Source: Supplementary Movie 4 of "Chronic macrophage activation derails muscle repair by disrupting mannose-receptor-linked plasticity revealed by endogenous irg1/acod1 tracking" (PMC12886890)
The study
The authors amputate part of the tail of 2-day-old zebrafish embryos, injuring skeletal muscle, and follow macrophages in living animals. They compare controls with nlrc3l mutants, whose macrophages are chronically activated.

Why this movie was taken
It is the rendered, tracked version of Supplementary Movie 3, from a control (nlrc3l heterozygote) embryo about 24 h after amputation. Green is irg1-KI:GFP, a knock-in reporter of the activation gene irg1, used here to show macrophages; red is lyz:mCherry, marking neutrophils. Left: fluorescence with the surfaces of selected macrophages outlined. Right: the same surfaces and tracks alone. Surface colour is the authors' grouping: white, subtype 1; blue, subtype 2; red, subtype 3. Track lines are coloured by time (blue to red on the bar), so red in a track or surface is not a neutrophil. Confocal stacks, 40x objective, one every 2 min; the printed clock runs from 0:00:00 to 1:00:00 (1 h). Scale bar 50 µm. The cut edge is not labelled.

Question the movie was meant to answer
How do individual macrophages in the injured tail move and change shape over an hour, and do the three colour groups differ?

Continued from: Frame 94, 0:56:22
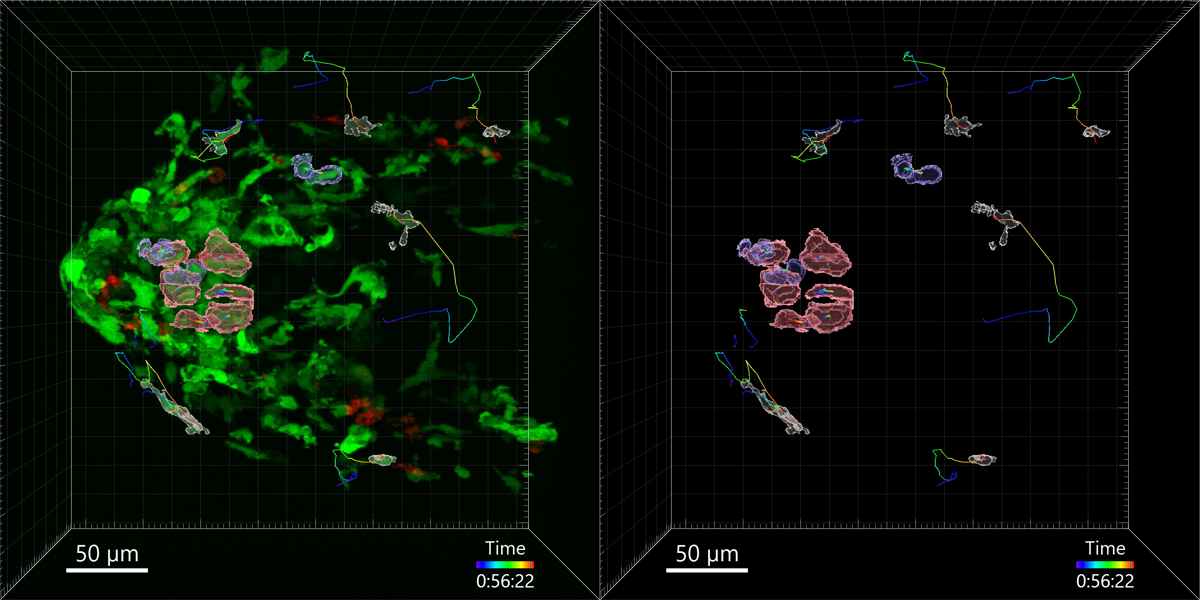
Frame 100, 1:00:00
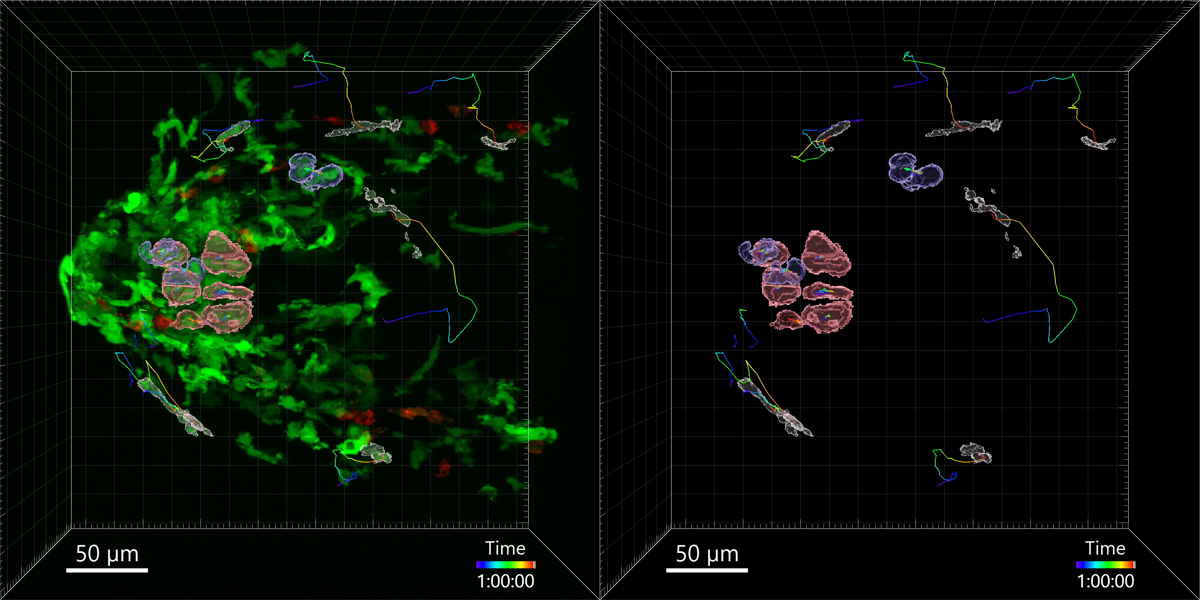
Subtype 1 macrophages are still rebuilding their shape as the hour ends. The upper-edge cell's outline stretches from about 25 µm into a spindle of about 45 µm across its previous path, but it now lies along a band of elongated macrophages and may include one. In the sparse-tissue cell, the forward protrusion gains about 10 µm. Its side process lengthens until it meets the second macrophage, then thins as the outline breaks into fragments, one of them on that other cell; contact is likely, its meaning unknown. The upper-flank cell loses its branches; the lower-margin pair still shares an outline.

Subtype 3 cells hold position, and two outlines separate again, favouring touching neighbours over fusion. The isolated subtype 2 cell stays in place. A neutrophil crosses the top of the subtype 3 block, moving about 30 µm in four minutes, so neutrophils still traffic among these fixed cells. Those beside the lowest subtype 1 cell spread out again.

Over the hour, shape and movement did go together: the sparse-tissue cell's track covers roughly 170 µm but ends only about 65 µm from its start, suggesting patrolling. Subtype 3 outlines half an hour apart still overlap by about two-thirds, while those of the sparse-tissue and lowest subtype 1 cells hardly overlap at all. These are few, selected cells from one control embryo.

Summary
About a day after amputation, irg1-reporter macrophages crowd the stump and include cells that crawl and cells that stay. Subtype 1 macrophages crawl by extending a front, contracting the rear and choosing a new front, each on its own timing and heading. The sparse-tissue cell stretches by 0:04, gathers by 0:16, swaps ends around 0:28 and advances at nearly 20 µm per two-minute step toward 0:50, with a second macrophage close behind. It covers roughly 170 µm but ends about 65 µm from its start. The upper-flank cell reverses repeatedly, and the upper-edge cell turns inward after 0:36. Actin growth and actomyosin contraction probably drive these cycles, but neither is labelled. Subtype 3 macrophages stay as a fixed block of smooth columns along the body axis, and their apparent extensions come from abutting neighbours entering one outline. Other cells move through this block: a bright macrophage lodges there from about 0:24 to 0:48 and neutrophils cross it. Subtype 2 cells travel little. The lyz:mCherry neutrophils are fewer and mobile, and briefly form a tight cluster around a macrophage at 0:34. The authors call subtype 3 muscle-encasing; no muscle or cargo is labelled here to show it.

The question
Partly answered. The three groups do differ: subtype 1 cells are ragged or elongated, change shape within minutes and travel; subtype 2 cells are lobed and stay nearly in place; subtype 3 cells are columnar, smooth and nearly fixed. Subtype 3 outlines half an hour apart overlap by about two-thirds, against almost nothing for two subtype 1 cells. Comparing 0:00:00, 0:28:29 and 1:00:00 shows this, and 0:16:22 and 0:50:18 show the crawling cycle. But the authors defined the groups by behaviour, so the difference is largely built in; the movie illustrates it more than it tests it. Subtype 2 shape change is the least secure, because outlines there gain and lose neighbours. Few cells were selected, in one control embryo, and location is confounded: travelling cells lie mostly in margins or sparse tissue. Function is untested. This movie cannot show mutant effects; in the matching mutant movie the authors outline subtype 1 only.

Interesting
1. The sparse-tissue macrophage turns by swapping ends (0:22–0:36), suggesting that competing fronts, rather than one steady wound cue, set its route. From about 0:38 a second macrophage crosses its tail, follows it and probably touches it at 0:58, so contact may also steer it. I am fairly confident of the swap and the follower, less so of the cause. An actin or PI3K reporter, imaged every 10–20 s with and without myosin inhibition, plus two-colour mosaic labelling, could test both.

2. Neutrophils converge on one spot beside an irg1-positive macrophage, form a cluster about 25 µm long at 0:34 and break up by 0:38, with a weaker gathering near 0:56. This could be a small swarm, as described in zebrafish tissue damage [PMC8298094], ended by the macrophage or by loss of the attractant. The cluster is clear; the cause is a guess. A dying-cell dye and a calcium or leukotriene reporter, with local macrophage ablation, could test it.

3. Some macrophages surround a dark or dim centre: one unoutlined cell keeps a hole 7–8 µm wide from about 0:20 to the end, and a thin-rimmed body about 10–13 µm across sits beside the isolated subtype 2 cell for most of the hour. They could be large phagosomes holding debris, vacuoles, or cells wrapped around another structure. I am sure that the rings last and unsure of their content. Labelled muscle, an acidic-compartment dye and a phagosome-membrane reporter could separate these.

